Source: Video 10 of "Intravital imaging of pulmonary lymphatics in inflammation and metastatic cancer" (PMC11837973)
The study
The authors built a small suction-stabilised window to film the region around superficial pulmonary veins, including collecting lymphatics and bronchovascular cuff spaces, in living, anaesthetised, mechanically ventilated mice, and use it to study lymph flow and cell movement in lung inflammation and metastatic cancer.

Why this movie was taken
It belongs to the lung metastasis part. Rosa26-mTmG mice were filmed 18 days after intravenous injection of B16.F10-ZsGreen melanoma cells. Green is ZsGreen made by the melanoma cells; it can mark whole cancer cells, their fragments, or cancer material taken up by other cells. Red is host cell membranes; magenta is blood plasma (Evans blue). Imaging is two-dimensional multiphoton. The first and last frames show different fields at different scales (bars 50 and 100 µm), so the file appears to join separate clips; the later one carries a printed label. A clock is printed, but its units are not stated and it may restart between clips. Heartbeat and ventilation can cause tissue motion.

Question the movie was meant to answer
In lungs carrying melanoma metastases, where is green signal found relative to the lymphatics and surrounding tissue, and what, if anything, moves through the lymphatics?

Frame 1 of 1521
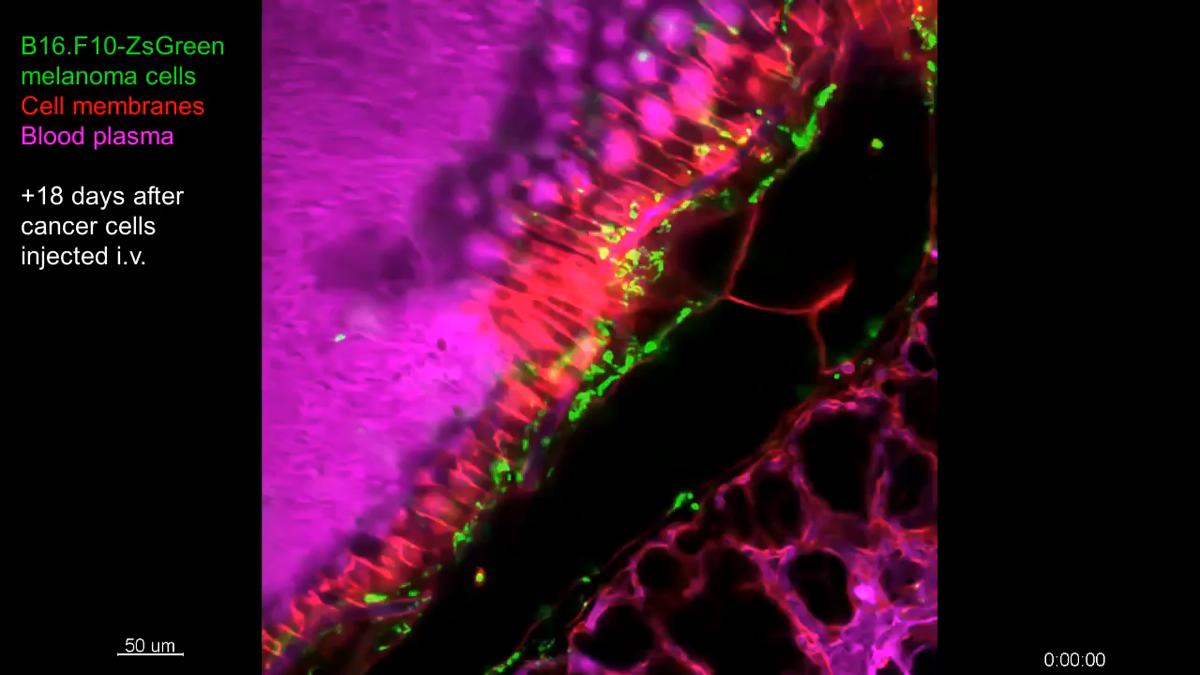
A collecting lymphatic runs here between a pulmonary vein and the air-filled lung. The vein is the broad plasma-filled vessel, and its thick wall shows closely spaced, membrane-labelled bands, probably the cardiac muscle sleeve that mouse pulmonary veins carry. On the opposite side, plasma-filled capillaries thread the walls of dark alveoli. The long dark space between them is probably the lymphatic lumen: it has a thin membrane-labelled lining, little Evans blue, and fine membrane sheets crossing it that look like valve leaflets. Such vessels normally drain fluid and immune cells from the lung toward lymph nodes, with valves limiting backflow; breathing and the heartbeat probably help drive the flow.

The experiment asks whether melanoma cells or their material enter this drainage route. At day 18, ZsGreen is already abundant in the tissue between vein and lymphatic, with smaller deposits along the alveolar side. Many of these are irregular clusters of small pieces rather than a solid tumour mass, which would fit debris held by perivascular macrophages, though small melanoma cells remain possible. Within the lumen, one small ZsGreen-positive body has a host-membrane rim, suggesting a host cell carrying tumour material, and another lies beyond the valve. A single frame cannot show whether either is travelling.

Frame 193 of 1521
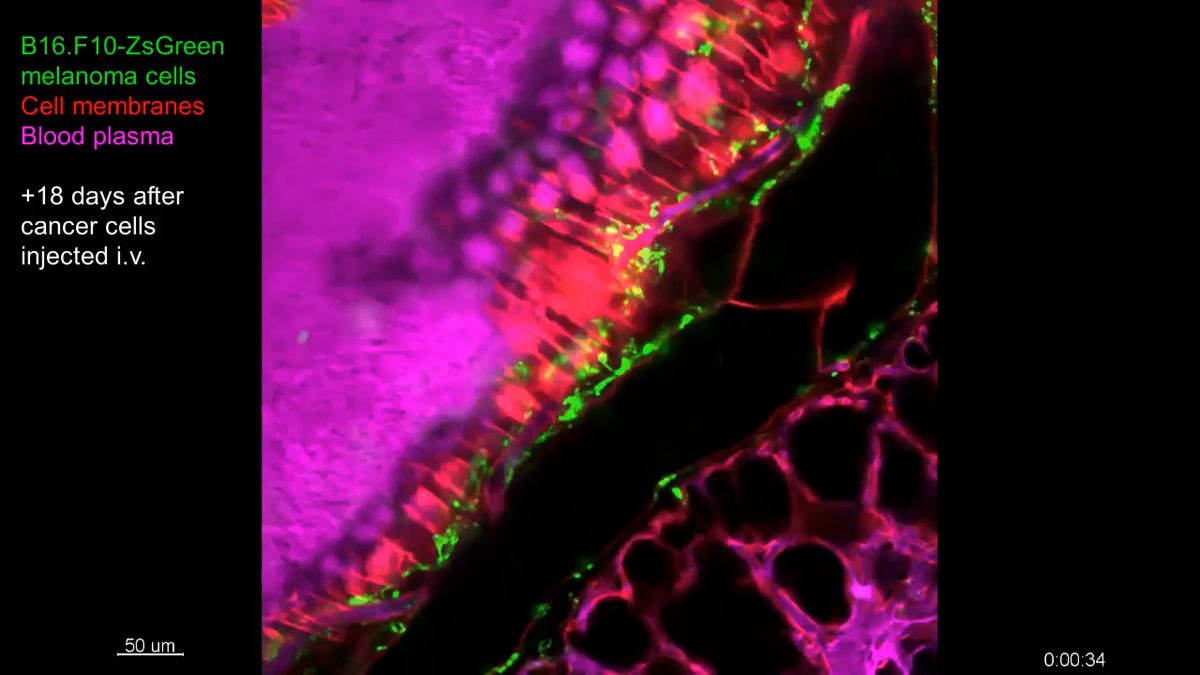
The lymphatic is carrying cells and tumour material toward the valve and beyond it, in one net direction. The ZsGreen-positive body with a host-membrane rim, probably a leukocyte holding tumour material, advances about 130 µm up the open stretch by clock 0:04 and then fades out of plane. A membrane-labelled cell without obvious ZsGreen follows it for roughly 170 µm. From 0:17 a brighter ZsGreen-positive body takes the same path, covering about 300 µm by 0:33, or near 20 µm/s if the clock reads seconds. Each moves in steps, with pauses and small slips backward, as cells would in pulsing lymph rather than crawling on the lining. Other bodies appear beyond the valve and drift away from it.

The valve is working. Its shorter leaflet swings by about 25 µm, parting from the longer leaflet and meeting it again about every 3.7 clock seconds as sampled, though a faster rhythm could be hidden. In another film from this study, a similar lung valve stops moving and stays open while the ventilator is off, so ventilation probably drives the swing here too. Net forward travel through a stepping stream fits a valve that limits backflow. The ZsGreen clusters between vein and lymphatic keep their arrangement, so they are lodged in tissue or held by resident cells.

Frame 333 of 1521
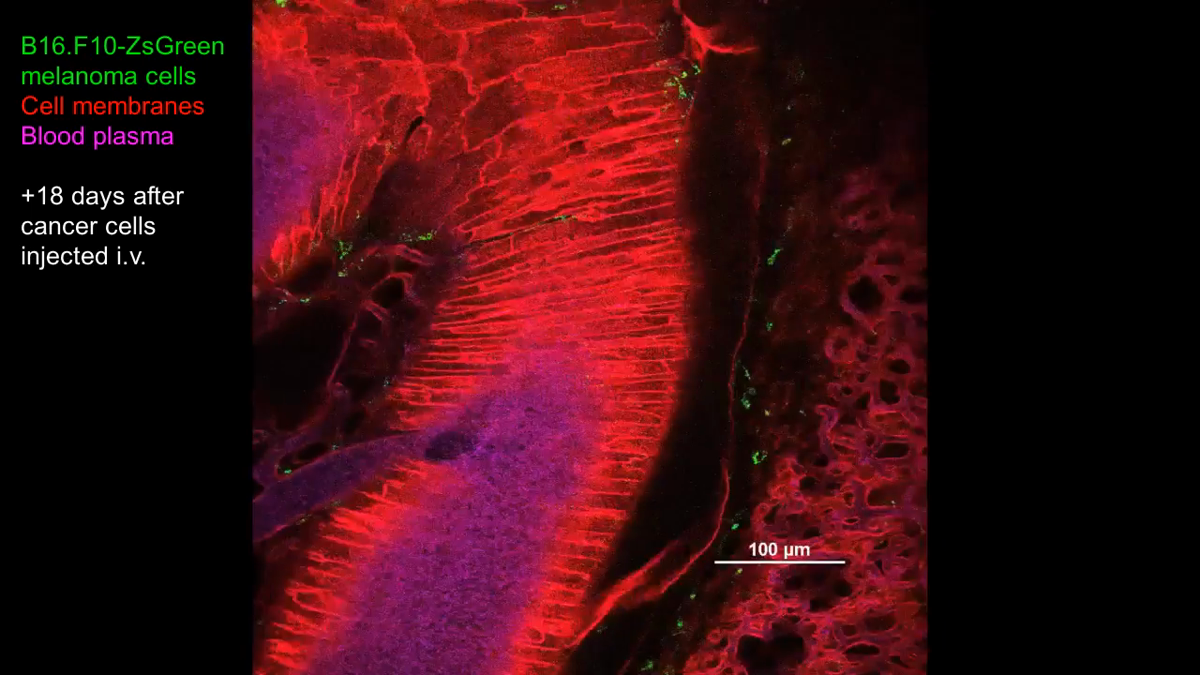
The lymphatic passes a tumour-laden body through its valve. A ZsGreen-positive body about 10 µm across, probably the one that had been approaching, reaches the gap between the leaflets at about 0:38. It then rocks back and forth there for some ten seconds while the leaflets open and close. It clears the leaflet tip at about 0:48 and travels roughly 100 µm farther, leaving the view soon after 0:54. Fainter membrane-labelled cells drift ahead of it. Lymph therefore runs from the open stretch through the valve, but a body can be held at the valve for several cycles before it is carried on. ZsGreen alone cannot tell a melanoma cell from a fragment or a loaded leukocyte. The tissue clusters stay put until the clip ends at 0:59.

The movie then cuts to a second field, so the differences are regional, not changes over time. Here a tributary joins a vein whose thick, banded wall again resembles a cardiac muscle sleeve. The dark channel beside it is probably another lymphatic, with membrane sheets near one end that may be valve leaflets. Scattered ZsGreen lies mostly outside its thin lining, in the tissue facing the alveoli, probably the cuff space. No clear ZsGreen-positive body is in the lumen at this moment.

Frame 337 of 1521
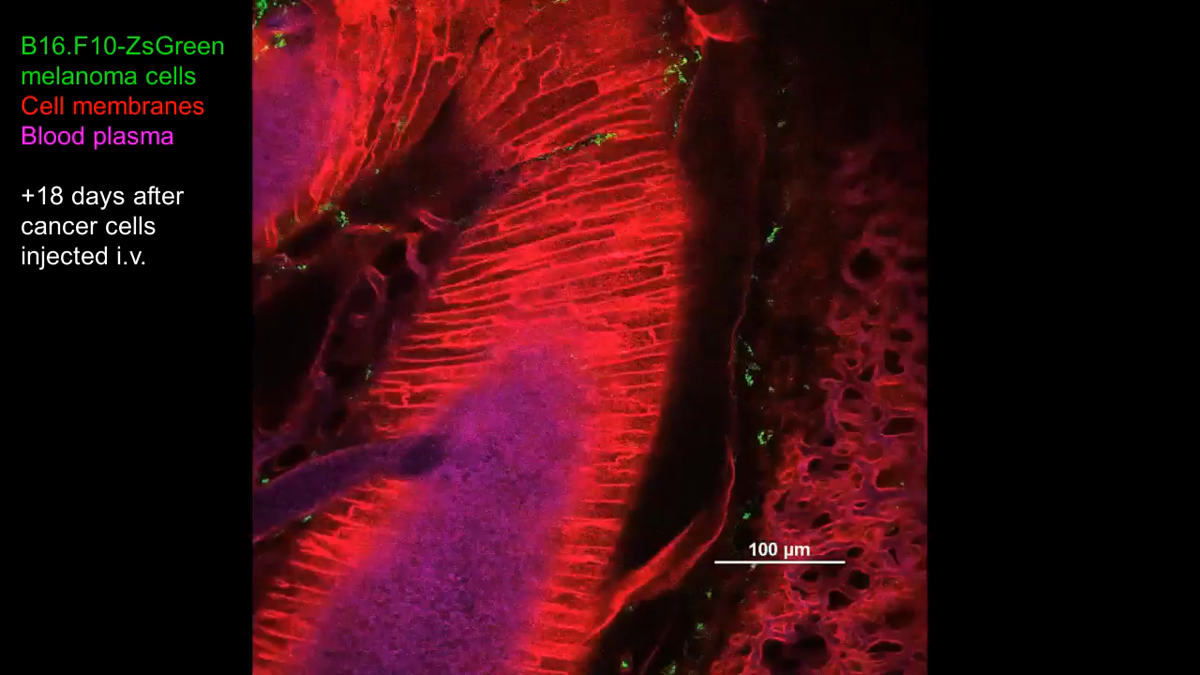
The vein's probable muscle sleeve is moving or being cut at a new depth, while the tumour material stays with its host tissue. The shift is uneven. ZsGreen in the cuff facing the alveoli moves about 15 µm with the lymphatic lining, but ZsGreen in a narrow cleft within the banded wall is displaced several times farther, and the bands around it change pattern. Beating of cardiac muscle in the wall, ventilation, or an obliquely cut plane drifting in depth could each do this. No clear narrowing of the vein lumen singles out contraction.

The cleft now shows a longer ZsGreen-positive string, more likely brought into the plane than newly arrived. It shows that tumour material also sits between muscle bundles, perhaps within macrophages there. The lymphatic lumen remains similarly wide and still lacks a distinct ZsGreen-positive body, so this interval gives no evidence of transport here.

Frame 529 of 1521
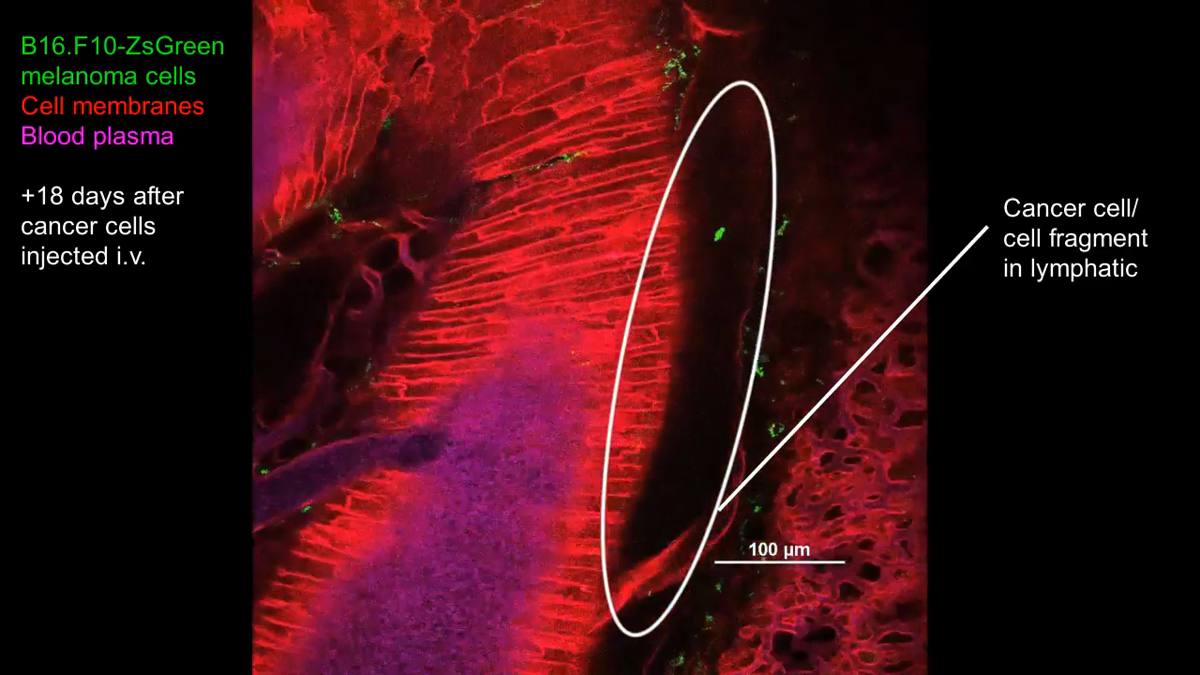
The lymphatic is now visibly carrying tumour material, and in one direction. Two bodies appear in succession, and each moves away from the probable valve, along the vein. The first is a host cell: a membrane-labelled rim encloses a small ZsGreen spot. It travels about 300 µm; the authors label it a leukocyte carrying cancer material, probably taken up by phagocytosis. The second enters near the valve and travels roughly 260 µm. It is brighter, about 10 µm long and has no clear host-membrane rim, fitting a small melanoma cell or a large fragment.

Both advance in steps and repeatedly slip back by tens of µm before moving on. That shared, stop-and-go path through mid-lumen suggests pulsing lymph carries them, rather than crawling on the lining. The ZsGreen deposits in the cuff and muscle cleft stay lodged. The vein wall shifts and returns throughout, which favours ventilation or heartbeat over steady depth drift, and the same motion may pulse the lymph. With no clock visible, speed is unknown, as is whether this direction leads to a lymph node.

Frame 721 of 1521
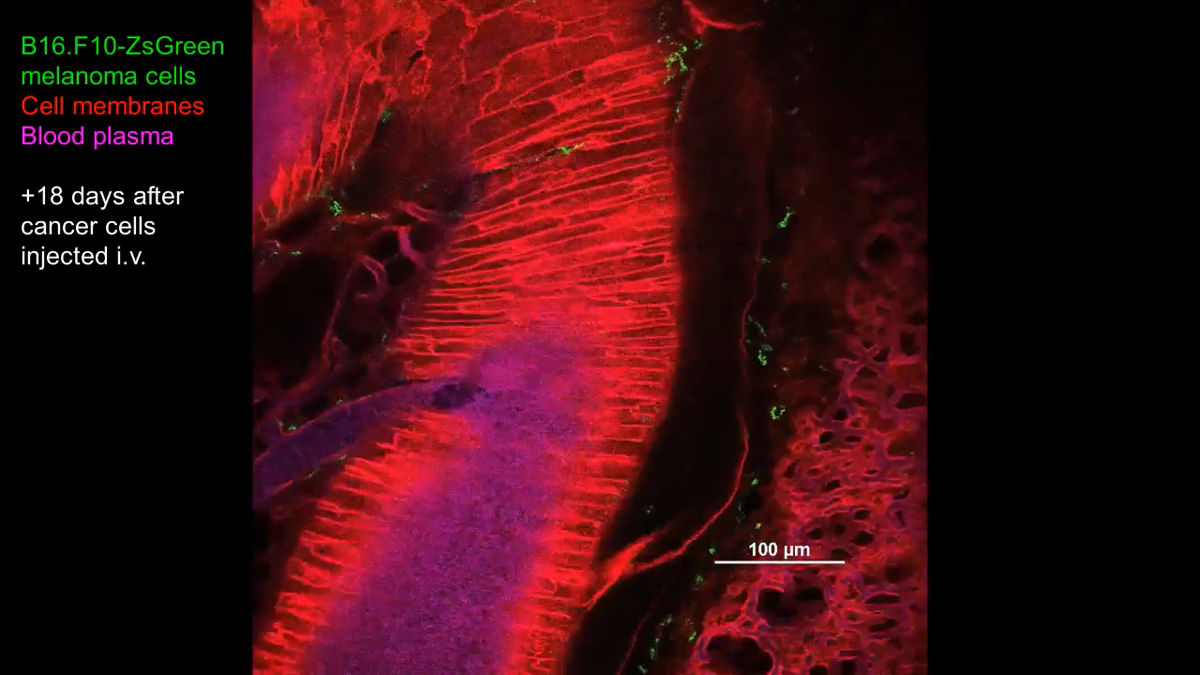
The lymphatic carries the bright melanoma cell or fragment out of view, then returns to mostly cell-free lymph. The body moves on along the same path, with a slip backward on the way, until it has covered about 360 µm from its entry, and is lost near the far end of the visible lumen by about frame 553. No comparably bright ZsGreen-positive body follows it, so delivery here is intermittent, although out-of-plane bodies would be missed. A faint ZsGreen speck now lies in the lumen near the probable valve, where the earlier traveller entered. It could be another small fragment, but its motion cannot be judged yet.

Tumour deposits in the cuff and muscle cleft remain with their host tissue as the vein wall shifts and returns, supporting cyclic motion from ventilation or heartbeat. The tributary mouth swings by more than 100 µm within the interval and ends about 50 µm from where it began. Movement during line-by-line scanning distorts this pattern, so it is not evidence of local muscle contraction. The valve sheets look more separate at times, but they move with the wall, so opening cannot be distinguished from a changed optical section.

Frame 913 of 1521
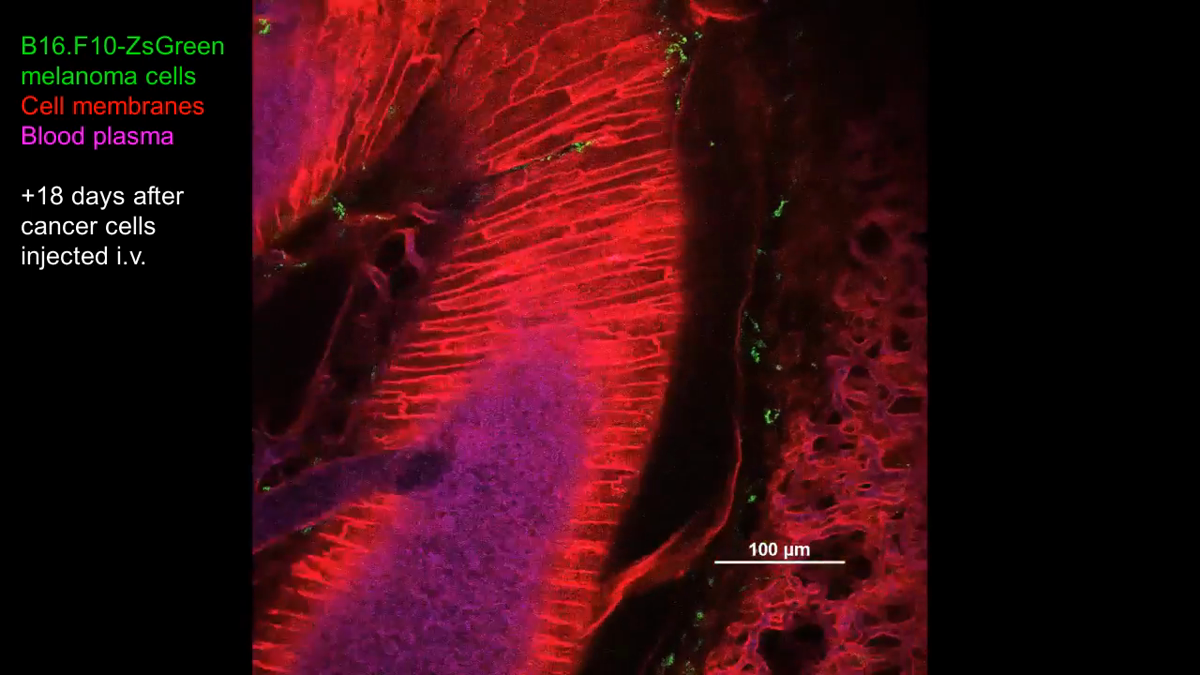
The lymphatic now carries a tiny tumour fragment slowly downstream. The faint ZsGreen speck near the probable valve rocks back and forth but gains ground with each run of cycles. By the end of the interval it has moved about 300 µm along the vein, in the direction of the earlier travellers. It takes roughly three times as many frames as the bright body did over the same stretch, so lymph was probably moving more slowly, or the speck was riding a slower layer away from mid-stream. At a few µm across, it fits debris or a vesicle better than an intact melanoma cell. Net progress despite repeated slips backward is what a pulsing stream behind a valve would produce.

The vein keeps swinging through about the same range as before: its tributary mouth moves by up to about 130 µm and returns, again favouring ventilation or heartbeat. The lymphatic tends to look narrower when the vein wall leans toward it and widens again afterward. Such squeezing could help pump lymph, though a changed optical section would look similar. The cuff and cleft deposits remain with their tissue.

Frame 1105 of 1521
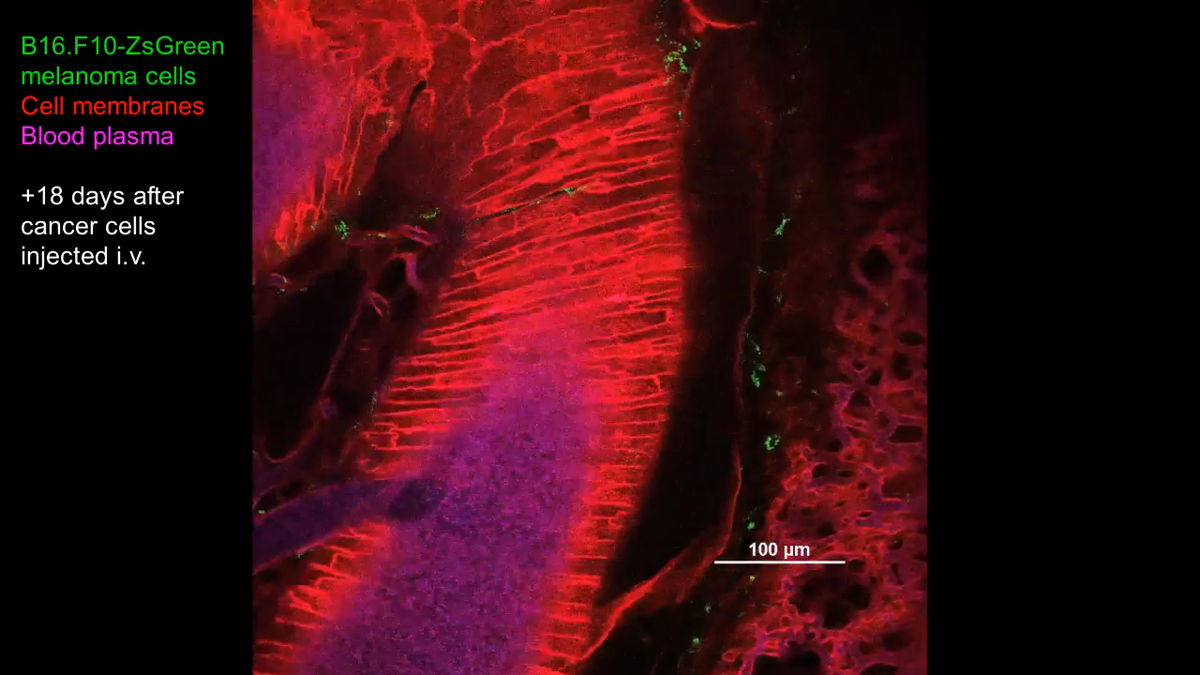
The lymphatic clears the tiny fragment and then shows no distinct tumour traffic. The speck moves on along the lumen and is lost near the far end of the visible stretch soon after about frame 928, so lymph carried it through the whole field. No bright ZsGreen-positive body replaces it before this moment. Delivery along this stretch remains intermittent, although bodies outside the optical plane could still pass unseen.

The vein keeps shifting along its length. Its tributary mouth moves one way and back through up to about 130 µm, while the lymphatic's outer lining and cuff deposits move much less. This continues to favour ventilation or heartbeat, and shows that the vein can slide or deform relative to neighbouring lung, perhaps through the loose cuff tissue.

As that tissue shifts, small ZsGreen deposits appear beside the tributary and keep their place relative to it. They were probably already lodged there. Tumour material therefore occupies connective tissue on both sides of the vein, but its form cannot distinguish small melanoma cells from debris held by macrophages.

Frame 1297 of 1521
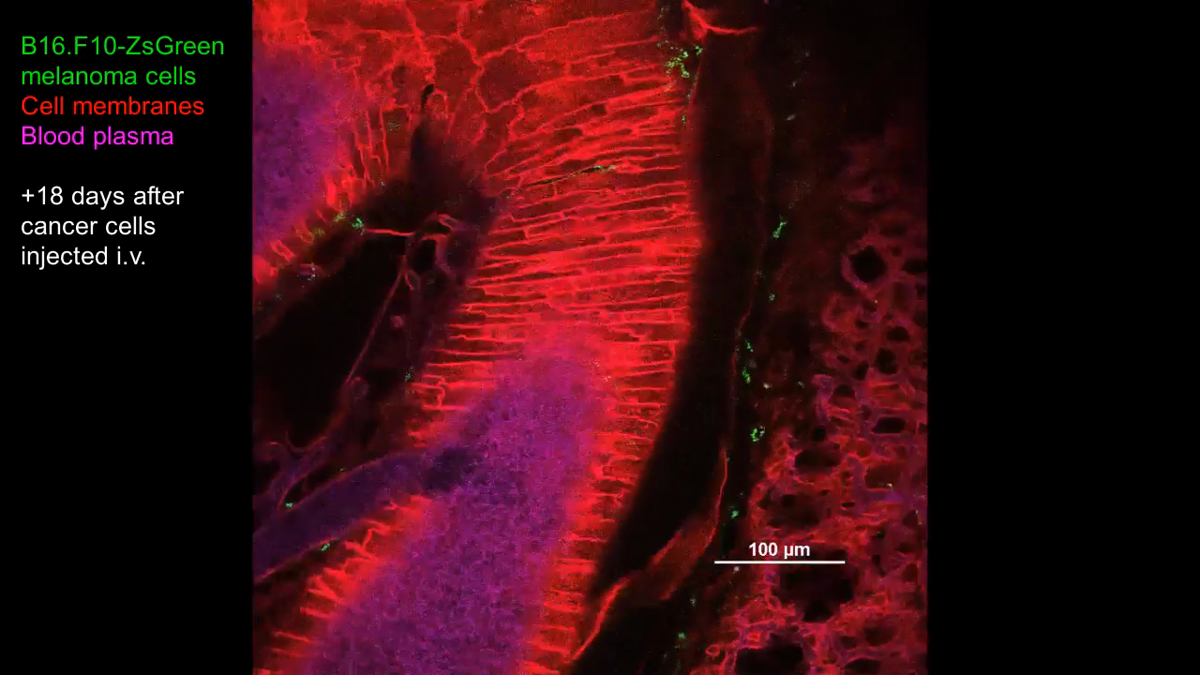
The lymphatic resumes carrying tumour material, now as a group of cells. Two compact ZsGreen-positive bodies, one larger than the other, first appear upstream of the probable valve and then emerge on its downstream side, so they have passed it. They travel side by side and then in file along the vein, advancing and slipping back, for about 350–420 µm until they leave the field. Their spacing widens from about 15 to 50 µm; then the larger one pauses and the smaller one overtakes it. Such reshuffling fits free bodies carried at different speeds across a lymph stream, with flow faster near the centre. Both carry some signal in the membrane channel, which would fit leukocytes holding cancer material, though intact melanoma cells or fragments remain possible.

Faint membrane-labelled cells without obvious ZsGreen move along ahead of and behind them, and at least one more cell with a small ZsGreen spot follows through the valve region. The stretch is clear again by the end. This burst shows that loaded and unloaded host cells probably share the same lymph. The cuff and cleft deposits do not join the traffic; they stay with their tissue while the vein shifts back and forth.

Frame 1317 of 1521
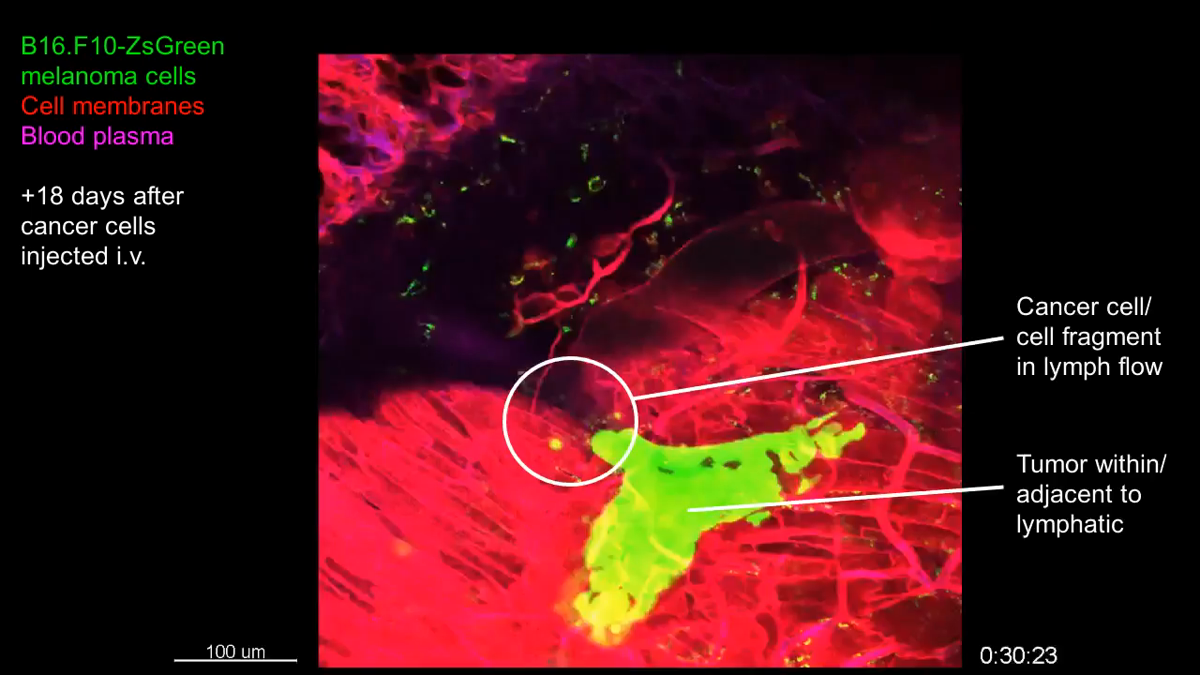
The second lymphatic stays clear of distinct ZsGreen-positive bodies until that clip ends, while its cuff deposits remain lodged. The movie then cuts to a third field, so the large tumour seen here did not grow during the interval.

Here melanoma forms a solid, continuous mass, with arms roughly 200 µm long, beside and over the banded tissue that is probably vein muscle. The authors label it within or adjacent to a lymphatic. Its smooth-edged, branching shape would fit growth confined by a channel, but one optical section cannot show whether it has entered the lumen. Small dark gaps and membrane-labelled strands suggest host cells or vessels in or over it.

Just off the tumour's tip, a round body about 10 µm across has mixed ZsGreen and membrane signal; the authors identify a cancer cell or fragment in lymph flow. Shedding from this tumour is plausible, but neither release nor movement is visible yet. Scattered small ZsGreen bodies, some ring-like, occupy the neighbouring dark tissue, probably cuff, and could be macrophages holding debris.

